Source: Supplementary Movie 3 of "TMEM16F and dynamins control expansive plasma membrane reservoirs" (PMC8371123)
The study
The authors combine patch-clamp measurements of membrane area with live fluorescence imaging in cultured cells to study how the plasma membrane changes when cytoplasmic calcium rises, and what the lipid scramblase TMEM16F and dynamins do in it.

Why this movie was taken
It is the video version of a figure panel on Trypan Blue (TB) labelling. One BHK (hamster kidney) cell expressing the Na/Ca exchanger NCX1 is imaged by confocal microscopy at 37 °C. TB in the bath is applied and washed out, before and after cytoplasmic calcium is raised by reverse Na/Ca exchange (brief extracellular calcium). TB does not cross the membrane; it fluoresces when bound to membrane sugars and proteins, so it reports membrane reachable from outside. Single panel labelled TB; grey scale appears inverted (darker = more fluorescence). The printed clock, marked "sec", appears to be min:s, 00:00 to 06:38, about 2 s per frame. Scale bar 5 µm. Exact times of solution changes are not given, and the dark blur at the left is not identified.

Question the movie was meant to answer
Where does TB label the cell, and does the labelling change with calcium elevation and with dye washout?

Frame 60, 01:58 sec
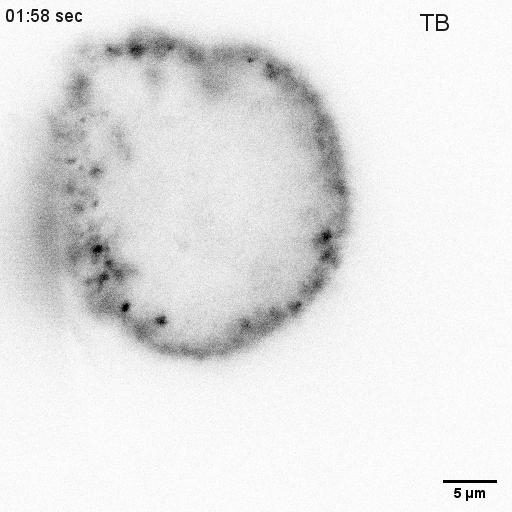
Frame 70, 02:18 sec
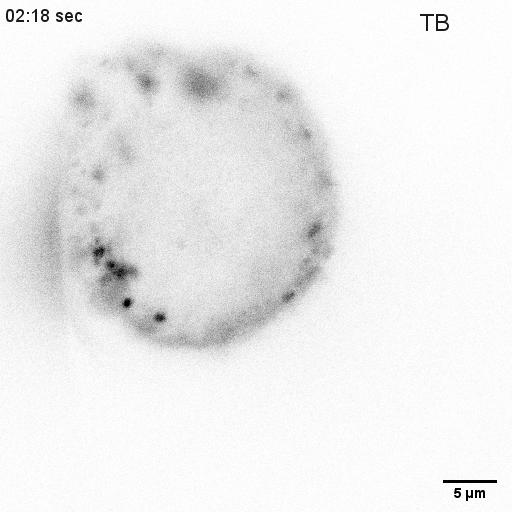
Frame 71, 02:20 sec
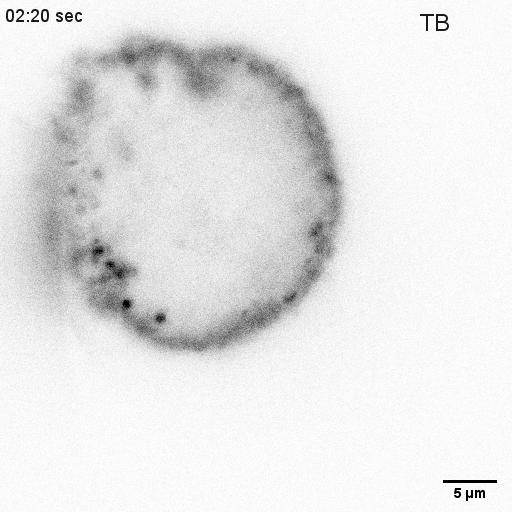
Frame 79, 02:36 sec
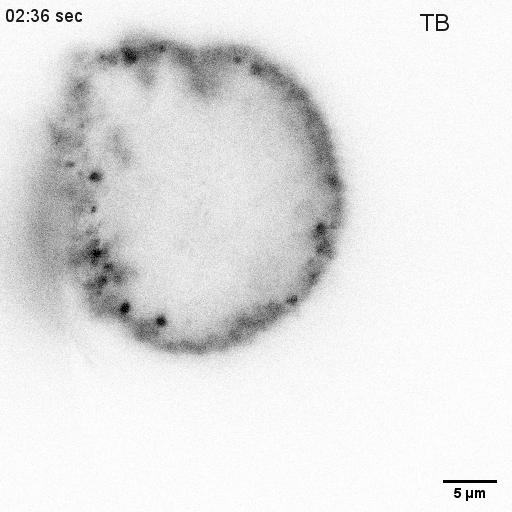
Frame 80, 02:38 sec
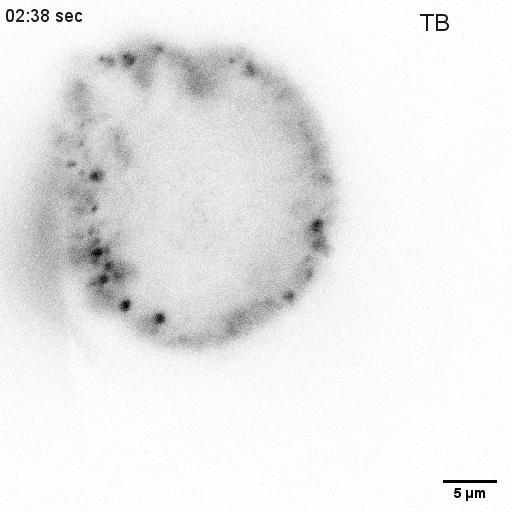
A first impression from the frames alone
Intense wash-resistant puncta sharpen within about 6 s around the end of the calcium pulse, and later dye exposures make none as strong. Seen: at 01:52 this region is a grainy, diffuse band. By 01:58, just after the Ca caption goes off, two compact puncta and a darker cluster stand out. They survive washouts, do not load when TB returns at 03:36 or 05:56, and fade over minutes. Later exposures without the Ca caption relabel the rim but leave no new punctum of comparable strength. Inference: calcium exposure or its removal may open a brief window in which some dye-filled pockets seal off as large endosomes, while most exposed membrane stays open. That would be a second, shorter-lived response inside the general opening. Movement into focus, or tightly bound dye on a condensed structure, could look the same.

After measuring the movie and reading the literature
Some calcium-opened pockets keep their dye after rinsing
After a brief calcium rise in one hamster kidney cell, most newly opened surface pockets lost much of their dye on the first rinse, but 7 of 23 bright spots kept it, the two strongest having formed within about six seconds and never measurably refilling; whether they had sealed was not tested.

No test of sealing exists in these movies: no quencher, pH pulse, z-stack or dynamin block. What follows is dye behaviour in one cell, with two others for comparison.

When calcium enters, dye-reachable pockets appear along the rim at once. Using bath grey level as the dye clock, I followed 23 puncta through the first rinse. Sixteen kept 23-62% of their contrast; seven kept 90% or more, six by total signal. Four of those seven share one cluster. The two brightest appear at frame 58, while the calcium caption is still on, and are near full strength six seconds later; one forms at the tip of an inward tuft that opened just before. The rim stays in place meanwhile. Retained puncta tend to appear later, but this depends on detection threshold (p=0.004 or 0.086).

The two bright puncta lose contrast in all three later labellings, while other sites load from about 8 to 50. Comparing dye-free periods on either side of the next labelling, 1 of 7 retained puncta gained, against 8 of 16 that washed. A simple slow-exchange pocket should have refilled visibly, although a small reload cannot be excluded.

I therefore favour pockets that pinch shut, or nearly shut, around the dye (about 55%). A narrowed neck or tightly bound dye are real alternatives. The second suggestion, a brief window set by the calcium pulse or its removal, is weaker. Later calcium-free exposures leave retained puncta here, a third to a half as strong. In Movie 7 two puncta loaded after calcium removal resist washing, and one relabels after a second pulse, which speaks against permanent sealing. In Movie 2 one of seven tracked K7r puncta persists for about 105 s.

The paper calls this labelling reversible, and Fig. 2C shows a nearly clean rinse, but with dye added after calcium. Trapping is described only for trehalose, in Fig. 2D. Residual spots are visible in Supp. Fig. 7H and washout is slow or incomplete in Supp. Fig. 8A, both without comment. The retained minority is thus visible in print but not described in the passages I read.

Calcium-triggered closure of large Ω-shaped pits is established, with direct tests, in chromaffin cells; massive endocytosis in BHK cells starts later. This is at most a new instance of a known kind. Its use is to qualify the statement that opened compartments stay open. An impermeant quencher on the retained puncta would decide it.

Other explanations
(1) Open pocket with a very narrow neck and slow exchange, about 20%. For: R1 relabels, slow TB washout after Ca in Supp. Fig. 8A, constricted necks described by the paper. Against: A and B filled in about 6 s yet did not refill in 14-24 s; a neck that narrows later would fit, and grades into closure.
(2) TB tightly bound in a condensed but open pocket, about 15%. For: retention without reload, progressive fading. Against: TB leaves neighbouring membrane within seconds. Untested.
(3) Focus or drift, about 5%. Against: lower rim at y 340-344 over f57-63 while spots brighten in place. One plane only, so not excluded for weak spots. The cell does shift at solution changes.
(4) Massive endocytosis, about 3%: starts 30-120 s after Ca in BHK-NCX1. A faster form exists.
(5) Pre-existing spots, about 2%: pre-Ca spots are DoG about 20 or less and B's site is 3-6.
Clipping as the cause is rejected: the rise precedes clipping and the difference persists in unclipped frames.

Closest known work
Nearest: PMC12526769 (Sci Adv 2025, passages opened): in chromaffin cells Ca influx closes pores of preformed Ω-profiles, making 200-1500 nm vesicles, shown with a membrane-impermeant bath dye; closure is actually tested there. Left as new here: a possible counterpart in BHK cells, in pockets only just opened by Ca.
PMC8371123 (source, opened): same pockets; trapping claimed only with trehalose.
PMC3839538 (passages opened): BHK-NCX1, same Ca protocol; massive endocytosis after 30-120 s, later and larger.
PMC6345885 (passages opened): Ca-triggered irreversible FM4-64 uptake in TMEM16F-null Jurkat cells, the arm opposite to expansion.
PMC5013665, PMC11166961, PMC10761761: search listings only, not opened.

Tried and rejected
Captions as dye clock (1-2 frames off; bath grey used). Focus drift during formation (rim steady). Simple slow exchange (over-predicts refilling). 'Only the Ca exposure leaves retained puncta' (false: G, H; R1, R2). 'All washed puncta reload' dropped: they brighten while dye is present, but only 8 of 16 keep a gain once it is gone. Later onset of retained puncta kept only as suggestive. Bleaching not separated from leak. Contrast drops in A and B when TB returns are at least partly background; quenching not pursued. Rim tracking can jump (A before f57, H at f115-116), so H's step may include a neighbour.

